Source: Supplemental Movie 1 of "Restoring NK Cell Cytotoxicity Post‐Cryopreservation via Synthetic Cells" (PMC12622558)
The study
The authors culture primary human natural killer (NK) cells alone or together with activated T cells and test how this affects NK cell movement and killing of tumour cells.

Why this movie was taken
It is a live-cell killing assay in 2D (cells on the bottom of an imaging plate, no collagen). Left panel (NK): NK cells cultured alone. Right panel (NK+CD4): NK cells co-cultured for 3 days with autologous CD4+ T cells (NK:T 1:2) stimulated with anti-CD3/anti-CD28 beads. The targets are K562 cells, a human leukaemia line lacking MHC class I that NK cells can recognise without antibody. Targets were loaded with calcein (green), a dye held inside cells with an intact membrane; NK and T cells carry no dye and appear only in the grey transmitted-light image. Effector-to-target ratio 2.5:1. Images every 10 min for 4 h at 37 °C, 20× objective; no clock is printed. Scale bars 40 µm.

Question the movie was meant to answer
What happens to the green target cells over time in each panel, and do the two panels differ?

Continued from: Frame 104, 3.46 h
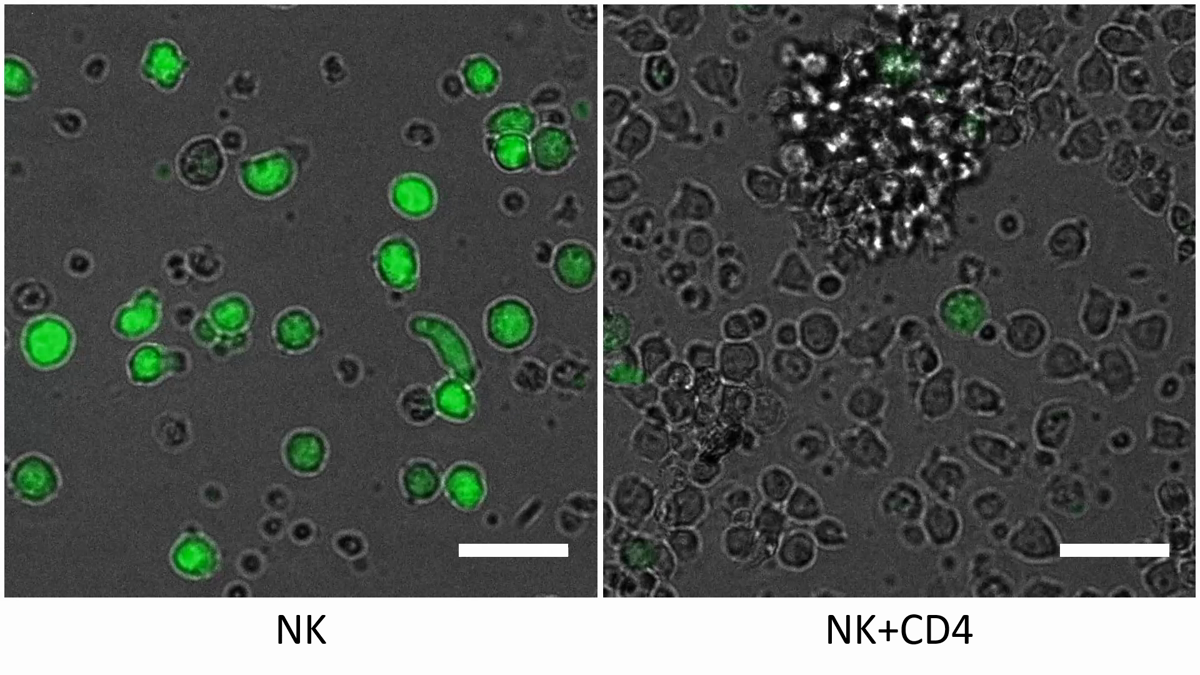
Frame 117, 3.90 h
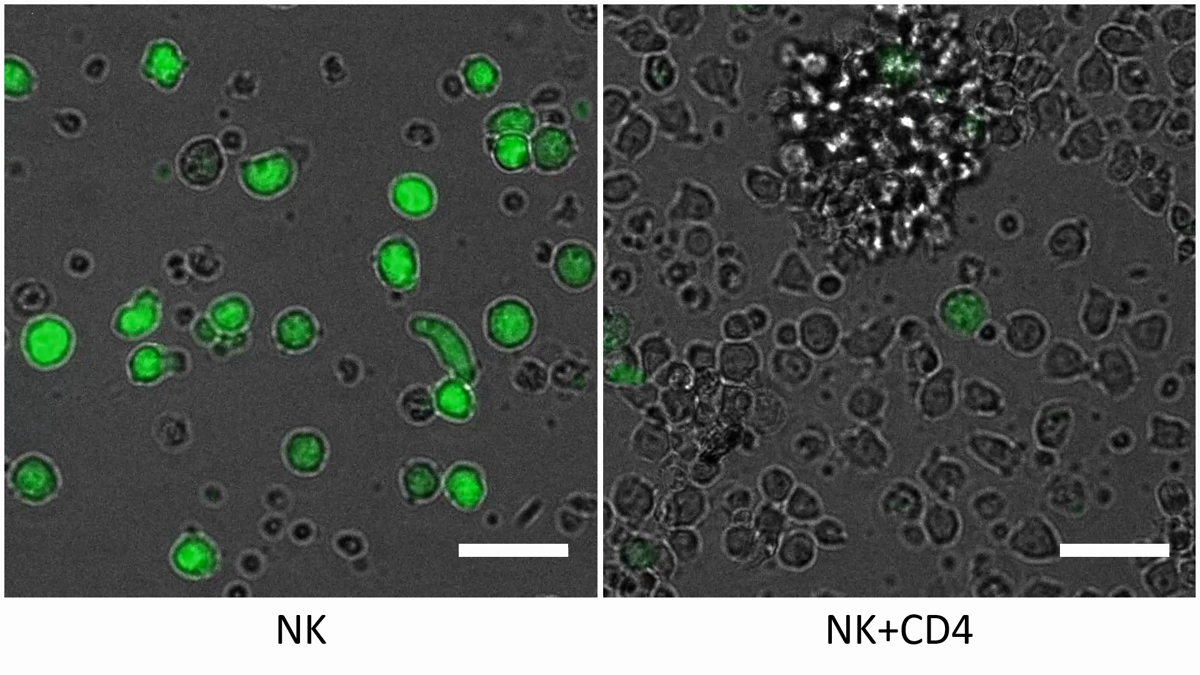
Neither population visibly changes: every calcein-holding K562 cell, blebbing lobe and crawling lymphocyte keeps its exact outline and position. Twenty-five distinct images have been shown in all, exactly what one image every 10 min over 4 h gives, so the last one probably is the 4-h state, held on screen. This interval therefore says nothing about motility or killing, and the fate of the blebbing target and of the round, grainy cell below the lymphocyte ball stays unknown.

The end state answers the assay's question for these fields. Beside NK cells cultured alone, about 22 of the initial 26 targets hold clear calcein, among a few ghosts, although many have dimmed and the panel's total signal is about half its starting value. Because most of those targets were never seen to lyse, slow leakage or bleaching probably explains much of that fall. In the co-culture, one moderately dyed cell remains clear, with faint or patchy dye elsewhere. Stronger NK activation by T-cell signals such as IL-2 could explain the faster, more extensive loss, but so could the many more lymphocytes in view or a T-cell contribution, which this movie cannot separate.

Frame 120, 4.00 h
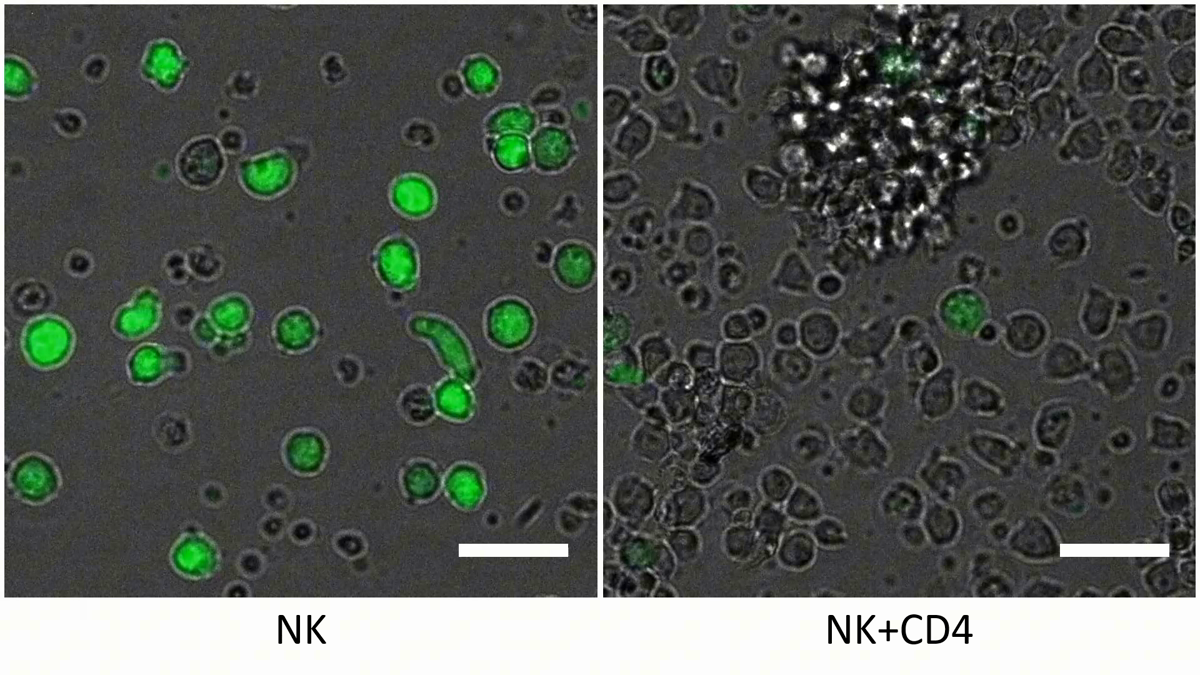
Neither population visibly changes: K562 targets, ghosts and lymphocytes all keep their outlines and positions. The slight shift in shading affects cells and empty background alike, so it is not calcein loss. With crawling lymphocytes and the blebbing target equally fixed, the final acquisition is probably still held on screen, and this adds no evidence about motility or killing.

The fates left open therefore remain so. Beside NK cells cultured alone, the blebbing target still holds dye in its main body and lobes, so its membrane has not grossly failed, but whether it was dying cannot be settled. In the co-culture, the round, grainy cell below the lymphocyte ball may be a survivor or a damaged cell that has not fully leaked. The contrast between the panels stands, with its cause unresolved.

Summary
NK cells kill by forming a synapse and releasing perforin and granzymes; K562 cells then lose calcein as their membranes fail. Both panels began with about two dozen dyed targets. In the co-culture, lymphocytes gathered around targets within 0.2 h and drew them into shared clusters. Losses accelerated from about 0.44 h, and by 1.04 h roughly seven clearly bright targets remained, alongside dim, patchy bodies probably left by damaged cells. The aggregates merged by 1.61 h, and the last strongly bright targets were gone by about 2 h. The mass then compacted into a ball while looser lymphocytes repeatedly gathered and spread beneath it, leaving one clear, grainy, moderately dyed cell at the end.

Beside NK cells cultured alone, most targets stayed dyed. Three lost their dye abruptly: one at the field's edge at about 1.75 h, one at about 2.35 h and one at 3.46 h. The second had carried a small undyed cell for some six images, and two such cells lay free beside the corpse, the best evidence of an NK kill in this panel. A fourth target drained slowly to a trace. Another blebbed and shrank from about 15 to 11 µm between 1.9 and 2.6 h, and one blebbed from 3.23 h, both still holding dye. Undyed bodies became about four times as numerous.

The movie holds 25 distinct images, as 10-min sampling over 4 h predicts, and then repeats the last. The times above come from frame number, so real times run later, by about half an hour at 3.46 h.

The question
For these two fields, the movie clearly answers what happens and whether the panels differ. Beside NK cells alone, 26 targets are dyed at the start and about 22 at the end, many dimmer; total calcein there roughly halves without matching lysis, so gradual dimming is not killing. In the co-culture, most bright targets are gone by 1.04 h, and only one clear, moderately dyed cell plus faint or patchy dye remains. Field drift, target exchange and thick aggregates make exact counts uncertain, but not the contrast. Dye-based counts may also miss apoptosis, since NK-killed K562 cells can keep calcein in apoptotic bodies (PMC4619620).

The movie only partly answers whether each NK cell kills better. Far more lymphocytes surround the co-culture targets, T cells are unlabelled, and there is no target-only or T-cell-only control. The study's Movie 3 helps: beside NK cells re-isolated from co-culture, targets with an unchanged reporter signal fall from about 15 to 5 per field, against 15 and 18 beside NK cells alone. T cells therefore need not be present in number during the assay, although that too is one field per condition.

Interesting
1. Aggregates may act as killing hubs, concentrating NK cells on captured targets. Recruitment is well supported; a causal role is uncertain, because some touched targets stayed bright. Label NK and T cells separately, block LFA-1 or ICAM-1, and compare target survival inside and outside clusters.

2. Effectors may simply reach targets late when NK cells are cultured alone. Free undyed bodies there rise from about 10 to 41; the early granular ones stay put like debris, but many later ones are small and compact, attach to targets and leave, so are probably NK cells. The rise is clear, although fragments add to it; co-culture undyed cells also look larger and more angular. Use CD56/CD3 labels and a viability dye, time killing from first contact, and test IL-2 addition or blockade.

3. Targets beside NK cells alone change from mostly round at 1.04 h to often irregular by 2.92 h, while keeping calcein. Sublethal attack, slow apoptosis with retained dye, or ordinary contractility could explain this. The change is clear; its cause is not. Image targets without NK cells, and add caspase and granzyme B reporters with longer follow-up.

